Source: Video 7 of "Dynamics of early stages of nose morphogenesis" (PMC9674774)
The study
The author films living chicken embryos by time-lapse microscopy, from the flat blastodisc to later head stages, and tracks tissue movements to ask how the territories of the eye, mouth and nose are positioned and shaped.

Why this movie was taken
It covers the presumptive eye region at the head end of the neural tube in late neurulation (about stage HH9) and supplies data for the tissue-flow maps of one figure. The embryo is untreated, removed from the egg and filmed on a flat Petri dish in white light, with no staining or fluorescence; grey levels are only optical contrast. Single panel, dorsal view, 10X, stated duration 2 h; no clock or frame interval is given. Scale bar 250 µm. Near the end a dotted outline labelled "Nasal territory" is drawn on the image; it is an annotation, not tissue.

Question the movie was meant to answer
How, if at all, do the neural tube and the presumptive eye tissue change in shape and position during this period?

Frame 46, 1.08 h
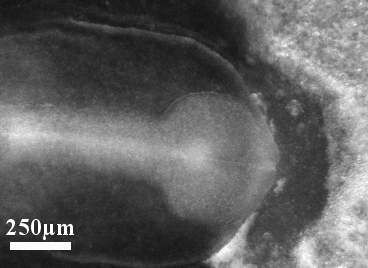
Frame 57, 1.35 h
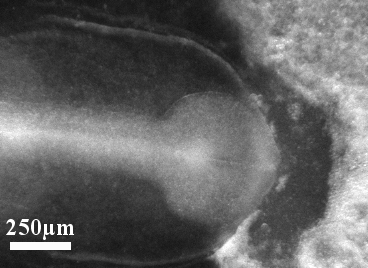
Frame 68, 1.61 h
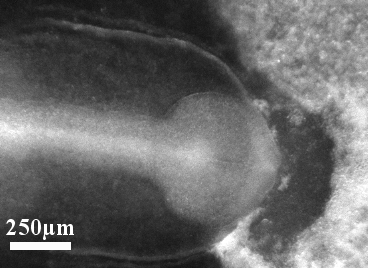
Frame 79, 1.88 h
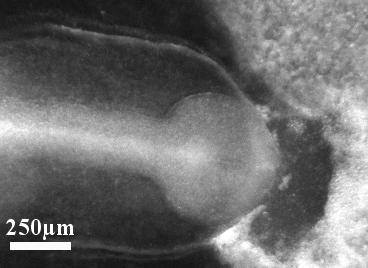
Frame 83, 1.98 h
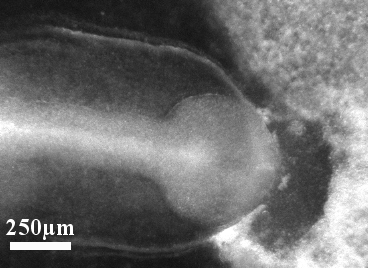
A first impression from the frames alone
An internal arc appears after closure and splits the forebrain outline into a round eye domain and a brighter rostral cap. Seen: until about 0.8 h the closed front looks optically uniform. From about 0.9–1.1 h a darker curved band separates a rounded caudal domain from a brighter crescent at the tip, and it persists to 1.98 h while the outer contour hardly moves. On the side of the swinging lip it seems to run into the line of the flanking fold. The notes do not describe it. Inference: it could be the edge of the head fold or foregut pocket seen through the brain, a furrow between optic and more rostral forebrain, or surface ectoderm and neural wall separating after closure. If it is a territory boundary it would matter for placing nasal and eye tissue. Focus or thickness shading is a serious alternative.

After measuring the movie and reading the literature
Bright front cap on chick forebrain after closure
In one filmed chick embryo, as the front end of the brain tube closes, its tip gradually brightens into a cap about 100 µm deep set off by an arc from the round eye region; this probably reflects thicker, newly joined tissue in front of a hollow brain, but the cause was not tested.

The tests that would settle what the arc is (a focal stack, sections, a changed light angle, markers) cannot be run on this material, and the clean arc was found in none of the five other movies opened. What follows concerns one embryo.

As the front of the neural tube shuts, an internal arc appears. Behind it lies the rounded eye-bearing domain; in front is a brighter cap about 100 µm deep, centred on the midline and absent from the sides. The first reader saw it correctly but dated it late. Relative to tissue just behind, the tip passes from darker (0.70) to equal at 0.58 h and 1.30 at 1.1 h, then falls to 1.19. Exposure jumps leave no step, focus is steady, and the time course survives every display setting tried, though its size does not.

The gap between the lips largely disappears at about 0.5 h, and the cap overtakes its surroundings straight afterwards. Lip tissue beside the open gap ends up in the cap, with the gap's rear end matching the arc within 5-10 px. Behind the arc the midline seam turns from bright to dark, while in the cap it stays bright. These facts suit newly apposed, thicker lips in front of the thinner roof of an opening cavity. I put this at about 50%; thickness and cavity are inferred.

Several results count against it. The sides show no bright rim, so a hollow sac alone is not enough. On the upper side the tissue behind the arc advances 12 px but the cap only 6, so arc and tissue do not simply travel together. Contrast weakens late. Video 2 has a bright, saturated tip already before closure; Video 9 gives only a by-eye resemblance; Videos 6, 8 and 11 do not test it.

A head-fold or foregut edge beneath the brain remains the main rival, about 25%. A territory boundary is unlikely: the author's nasal outline maps into the cap, but the author calls nasal tissue darker because thinner in another movie, and the cap is bright.

The paper does not describe the arc in what I read, but it reports dilation at closure, shows similar wall contrast, and itself explains contrast by thickness. The fate-mapping passages opened do not address it. I judge it a probable, ordinary optical consequence of closing a hollow forebrain.

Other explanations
1. Head-fold, foregut or underlying membrane edge seen through the brain, about 25%. For: the crescent meets the flanking folds at both ends; the bright extra-embryonic sheet nears the tip late; unequal motion across the arc on the upper side. Against: the arc advances with neural texture at y=150-175, and the neural seam changes sign at about the arc. A deep fold travelling with the head is not excluded.

2. Surface ectoderm separating from, or pressed against, the neural wall, about 12%. For: an outer layer is visible around the eye sacs in Video 9; compression on the upper side. Against: the seam runs through the cap, and about 100 µm is deep for one epithelium (inference).

3. Illumination, focus or display alone, about 6%. For: two-slit oblique lighting, changing exposure. Against: flat focus index, no exposure step, same time course in 9 of 9 display settings. Lighting angle itself cannot be tested.

4. Eye/telencephalon or eye/nose territory boundary or furrow, about 7%. For: the author's nasal outline, carried forward from frame 14, ends in the cap: tip (258,147) to (266,152); flow differs across the arc at y=140. Against: no such flow difference at y=150 or 175; no marker; the author describes nasal tissue as darker in another movie, while the cap is bright. Flow is a 2D projection and cannot separate layers.

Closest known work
Nearest: PMC9674774 (source, opened). Same: closure followed by dilation, bright walls and dark interiors, contrast attributed to thickness. Left as new: only the description and time course of this arc in one embryo.

PMC12830808 (opened, passages). Fate map of the HH10 chick anterior neural tube, with midline folds and forebrain growth. Same: forebrain at about the end of this film. Differs: starts at HH10; no neuropore closure or bright-field arc in the passages read.

PMC3628928 (opened, passages). Dye fate map of chick optic vesicle from about 12 somites. Differs: retina origins, not the rostral tip.

PMC9823106 (not opened, abstract): Brillouin time-lapse of chick neural plate during closure. PMC5826324 (not opened, abstract): review of eye-vesicle birth.

That the closed forebrain is a hollow vesicle with a rostral wall from fused anterior folds is established textbook knowledge, not something these searches returned.

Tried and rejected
- Exposure or focus jump as cause: no step, flat focus.
- Display curve as cause: time course kept in 9 of 9 offset/gamma settings, size not.
- Generic bright rim of a hollow sac: absent at the sides.
- Uniform tip until 0.8 h: rejected.
- Fixed background structure: rejected, since the arc advances in frames 23-43.
- "No flow difference across the arc" (my earlier claim): withdrawn; there is one at y=140.
- The first seam measurement was off the seam early and gave slightly negative rear values; replaced by the fitted seam.
- Tracked point (150,240) from frame 2 starts near the open gap and has forward-backward error 1.4-4.7 px; not used.
- Lateral rim in Video 2: inconclusive, saturation and coarse edge finding.

